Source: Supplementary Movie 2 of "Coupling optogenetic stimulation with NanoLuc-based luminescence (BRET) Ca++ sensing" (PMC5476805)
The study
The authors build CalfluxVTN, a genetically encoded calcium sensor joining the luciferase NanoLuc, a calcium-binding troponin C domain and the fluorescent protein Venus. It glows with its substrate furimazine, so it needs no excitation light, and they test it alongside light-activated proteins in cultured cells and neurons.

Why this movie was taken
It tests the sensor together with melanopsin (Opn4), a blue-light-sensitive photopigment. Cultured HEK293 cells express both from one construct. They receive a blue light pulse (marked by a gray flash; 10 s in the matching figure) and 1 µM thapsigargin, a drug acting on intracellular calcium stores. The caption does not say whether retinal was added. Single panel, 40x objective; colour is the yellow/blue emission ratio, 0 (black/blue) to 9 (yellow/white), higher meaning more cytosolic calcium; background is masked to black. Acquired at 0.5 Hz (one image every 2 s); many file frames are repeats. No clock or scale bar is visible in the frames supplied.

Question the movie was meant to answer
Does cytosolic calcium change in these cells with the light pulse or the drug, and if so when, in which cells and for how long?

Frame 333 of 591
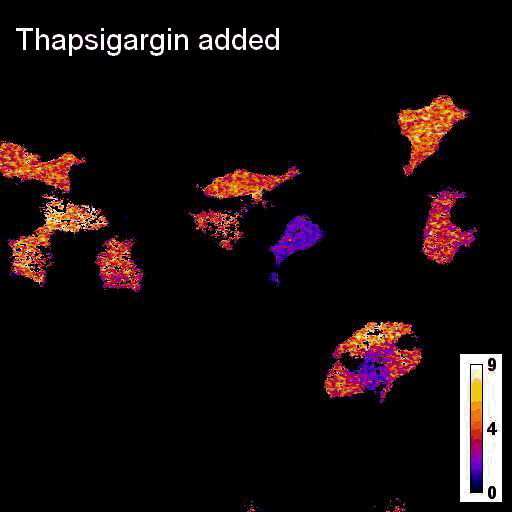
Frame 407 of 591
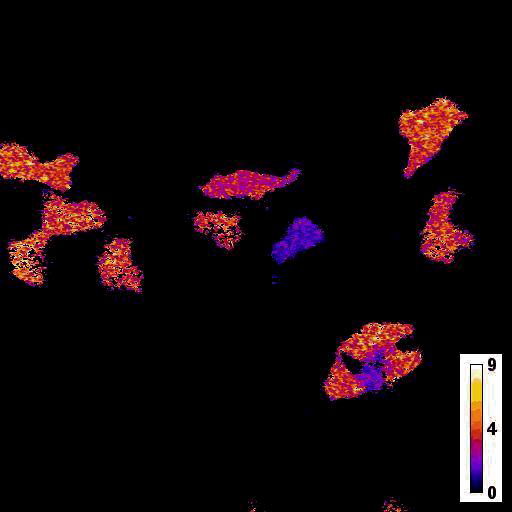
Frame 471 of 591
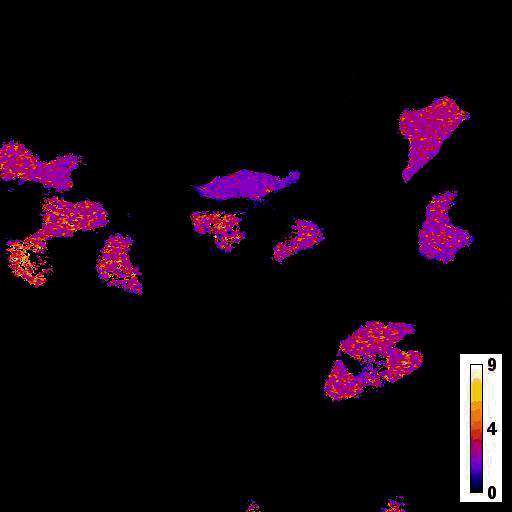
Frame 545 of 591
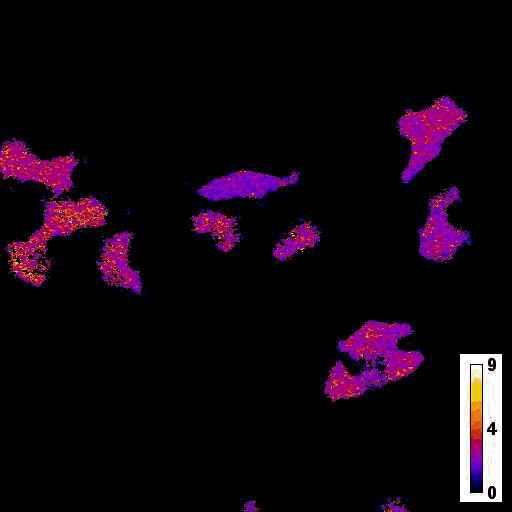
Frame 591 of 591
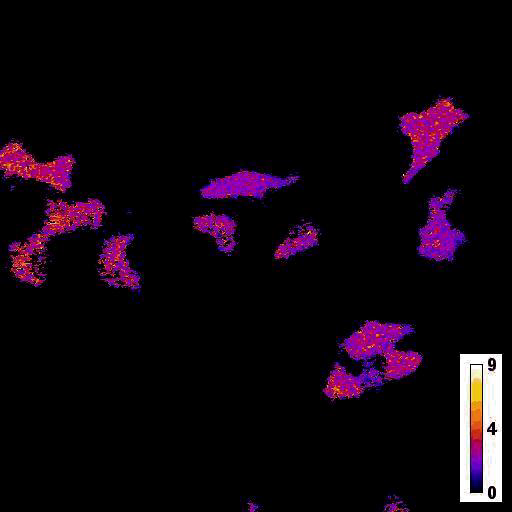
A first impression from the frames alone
One cell keeps swinging its calcium when SERCA should be blocked. Seen: the ratio falls from about 6 to about 2.7 near 355, returns above 4 by 405, then makes smaller swings for minutes, including a rise to about 4 late on. At 355-371 it is far below the pair just above it, which is near its second peak. Established: thapsigargin blocks SERCA, so store-cycling oscillations should be suppressed when block is complete. Inference: intermittent entry, calcium-dependent switching of Orai channels or plasma-membrane pump, mitochondrial uptake and release, or incomplete SERCA block could produce this.

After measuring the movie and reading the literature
One cell's calcium keeps swinging after thapsigargin
After a drug that blocks the pump refilling the cell's calcium store, 1 of 14 measured cell regions in one movie showed three separate later calcium rises over about seven minutes, while the other 13 showed one main slow hump each.

The tests that would settle the mechanism (calcium removal, Orai block, an ER sensor, a higher dose, a calcium-insensitive reporter) cannot be run on this movie. What follows is one cell's behaviour, with its cause untested.

Thapsigargin stops the SERCA pump that refills the endoplasmic reticulum. Calcium leaks out and store-operated channels open; a rise and slow decline are expected (established). Most regions here rise, dip near frame 345, show one broad hump and decline. The cell below the upper pair in the left cluster does more.

Its decoded ratio goes from 1.05 to about 4.6, falls to 2.25 at 355, then peaks near 401 (3.7), 450 (3.55) and 548 (3.1). With one threshold, 1 of 14 regions has three later peaks; none of the other 13 has more than one, although four of them show small extra bumps at a lower threshold. The whole cell moves together, and the peaks survive a fixed mask of always-lit pixels. The same type of measurement detects histamine oscillations in HeLa cells.

Several results limit this. Relative to signal level, the target fluctuates only 1.5 to 2 times more than the upper cells. The clear peaks are 49 and 98 frames apart, so no regular rhythm is shown. The 548 event is nearly shared with a neighbour that is also changing shape. A second cell falls and rises again once.

The first reader's interpretation is therefore partly supported. Swings on a raised baseline fit continued entry under delayed feedback, but complete SERCA block is assumed, and residual pumping is a serious rival. The cell was quiet between light recovery and drug, which argues against lingering melanopsin signalling alone.

The paper uses thapsigargin as a positive control. Fig. 5b omits this cell; Fig. 5c ends near 850 s, before the last two clear peaks. Supplementary Fig. 5a plots secondary humps in cells without melanopsin, without comment. The humps are thus plotted; this repeated pattern is not.

The nearest opened paper, on HEK293 cells in 2 uM thapsigargin, reports decay without oscillation. That either makes this cell unusual or warns that one cell is too few. Slow oscillations of store-operated signals are reported in HeLa cells with PMCA4b and in T cells at low thapsigargin. One cell in one uncontrolled movie is best called a new case of a known kind.

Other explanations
1) Incomplete or uneven SERCA block (about 28%). For: 15 nM thapsigargin gives oscillations in T cells with pumps still working. Against: 1 uM here, a large immediate response, and a last event about 8 min after addition. Untested: needs ER sensor or higher dose. 2) IP3-driven release from lingering melanopsin/Gq signalling, released ATP or NanoLuc self-stimulation (about 12%). For: melanopsin is expressed and light was given. Against: flat in frames 200-300 (SD 0.025). Untested: needs a melanopsin-free field; the paper's melanopsin-free cells show secondary humps, which weakens a melanopsin requirement for humps, not for repeated swings. 3) Mitochondrial or Golgi uptake and release (about 8%), untested. 4) Cell stress, contact or mechanical change (about 5%). For: late shape change, and the 548 event is nearly shared with the lower-right cell. Against: the 401 and 450 events are not shared. 5) Artefact of focus, mask, filter switching or substrate (about 2%). For: area and ratio anticorrelate, expected because blue light makes the mask; no insensitive control. Against: peaks survive a fixed always-lit mask, neighbours in the same focal plane stay smooth, swings last tens of seconds versus about 100 ms switching. Percentages are judgements.

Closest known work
Nearest opened: PMC11234650 (passages): HEK293, thapsigargin, calcium outside; same cell type and drug, but decay without oscillation. It also recounts slow oscillatory signals after CRAC activation in HeLa cells expressing PMCA4b (Paszty and colleagues, not read), the nearest in kind; differs in cell and overexpression. PMC10641176 (passages): models and cites (Dolmetsch and Lewis, not read) CRAC oscillations in T cells under about 15 nM thapsigargin without agonist; differs in cell, dose and working SERCA. Less close, keyword passages only: PMC10083721 (HEK293 thapsigargin kinetics; the searched words found no oscillation passage), PMC4653679 (serum-evoked oscillations and mitochondria), PMC5021255 (review), PMC9266177 (ATP-evoked HeLa oscillations). Recalled, not tested: parotid acinar cells in thapsigargin. Left as new: a single HEK293 cell, expressing melanopsin, with three later rises in 1 uM thapsigargin.

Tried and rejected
Nearest-colour decoding clustered at about 3.8 from colour compression, replaced by brightness. A rhythm of about 97 s, stated in my first draft, is withdrawn: it relied on the 498 event, which the fixed-mask trace does not show (it shows 516), and autocorrelation is 0.11. My first draft's count of 12 overlapping ROIs is replaced by 14 non-overlapping regions. Focus, mask and spill-over: rejected by fixed mask, tiles and neighbours. Travelling wave: none resolved at 2 s. Blind detector: the same type of measurement finds 4 and 6 peaks in two histamine-treated HeLa cells. Neuron movie viewed; no thapsigargin.

